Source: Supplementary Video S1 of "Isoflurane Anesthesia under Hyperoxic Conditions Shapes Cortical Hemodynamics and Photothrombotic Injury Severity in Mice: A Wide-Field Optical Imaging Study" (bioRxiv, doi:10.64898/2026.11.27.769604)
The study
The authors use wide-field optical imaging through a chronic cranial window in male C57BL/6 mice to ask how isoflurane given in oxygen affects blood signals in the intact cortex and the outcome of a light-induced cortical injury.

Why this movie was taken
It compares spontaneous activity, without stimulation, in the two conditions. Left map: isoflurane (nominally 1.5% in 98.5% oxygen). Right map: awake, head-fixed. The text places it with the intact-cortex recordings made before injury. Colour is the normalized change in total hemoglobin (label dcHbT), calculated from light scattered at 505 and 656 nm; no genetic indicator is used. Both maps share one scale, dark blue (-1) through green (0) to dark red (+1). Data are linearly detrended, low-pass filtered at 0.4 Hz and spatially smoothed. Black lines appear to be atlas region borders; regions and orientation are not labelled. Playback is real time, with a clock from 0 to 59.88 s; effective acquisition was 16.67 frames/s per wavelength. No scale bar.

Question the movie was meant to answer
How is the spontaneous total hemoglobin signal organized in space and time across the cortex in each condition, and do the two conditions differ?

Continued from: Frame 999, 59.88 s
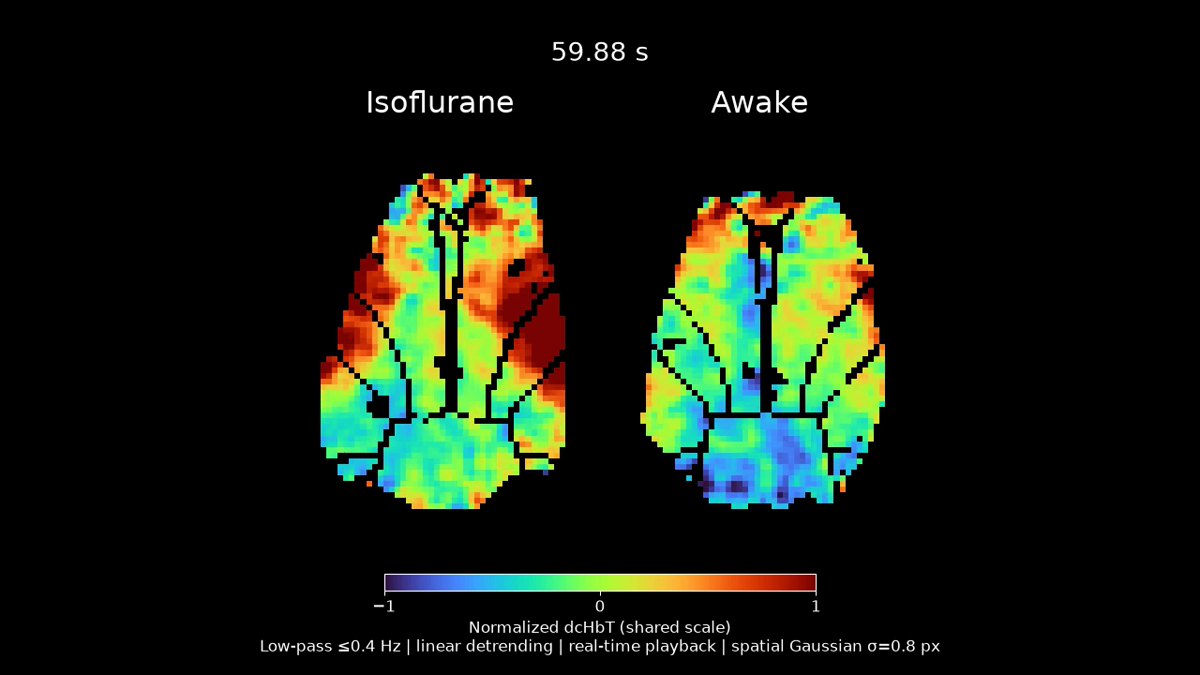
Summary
Pial and penetrating arterioles set local blood volume, and capillaries and veins drain it; total hemoglobin tracks that volume. In the anesthetized cortex, lateral territories of both hemispheres swung on two timescales. Slowly, they were mostly full at 6-15 s, at the scale floor by 20 s, and split into two zones at 24-29 s. Faster cycles recurred along the outer rims, with deep troughs near 30.7, 33.6, 36.5, 39.1, 44.5 and 51.6 s and shallow ones near 41.5 and 47.8 s; the rims then filled at 57-58 s while the near zone was low. The large midline territory made small opposing changes. The awake cortex varied in changing patches, including large-territory lows near 22.7 and 27 s, until a broad surge at 37-39 s filled that territory. Deficits followed near 42 and 47.7 s, with an uneven rebound at 44 s between them, then a slower surge peaking near 57 s. Neurovascular coupling, arousal, slow pressure changes and motion could each contribute; none was measured. The first and last grainy frames are probably distorted by filter edges, so I give them little weight.

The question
The movie answers partly. Under isoflurane, the largest fluctuations sit in lateral cortex, are strongly correlated between hemispheres (about 0.9) and often abrupt, while the large midline territory stays near reference (19.32 and 44.04 s) and runs opposite to the outer rims (correlation -0.88, no lag). Most rim fluctuation lies below 0.11 Hz or at 0.2-0.4 Hz, with little between. Awake fluctuations change pattern more, put more lateral power at 0.11-0.2 Hz, sometimes span nearly the whole cortex and recruit the large territory with the rest (lateral correlation +0.36). The conditions therefore differ in this minute. Both show bilateral changes, and both can show a midline strip moving against its surroundings, so neither feature is unique to isoflurane. Normalization and clipping prevent comparison of absolute volume or true peaks, and one minute per condition cannot show reproducibility or cause.

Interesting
1. The anesthetized outer rims collapse and refill about every 2.5-4 s, with depth varying more than timing. Isoflurane-anesthetized rats burst about 24 times a minute, with largely mirrored spread in the two hemispheres (PMC7835516), so burst-driven dilation is a good candidate. Ordinary breaths, about 130 a minute in mice on 1% isoflurane (PMC6737457), are too fast for the 0.4 Hz filter; slow pressure changes or motion of curved cortex remain. I am confident in the rhythm, not its cause. Simultaneous EEG, respiration, arterial pressure and motion tracking, without the filter, would separate these.

2. Near and far lateral zones under isoflurane fill separately (24-29 s), and near zone and rims reverse (51-58 s). They may have different arterial supply, perhaps a watershed between arteries, or separate neural drive. Confidence is moderate for the zones, low for the mechanism. Vessel angiography, laser speckle flow imaging and neuronal calcium imaging could test this.

3. The large territory mirrors the anesthetized rims in small opposite swings without visible delay. Blood shifting within the closed skull could do this; in awake mice, large midline draining veins lose hemoglobin at locomotion onset before cortical vessels fill (PMC11931294). Motion or normalization could also. Confidence is high in the pattern, low in the explanation. A hemoglobin-insensitive wavelength to expose motion, and two-photon measurement of arteriole and vein diameters, would help.

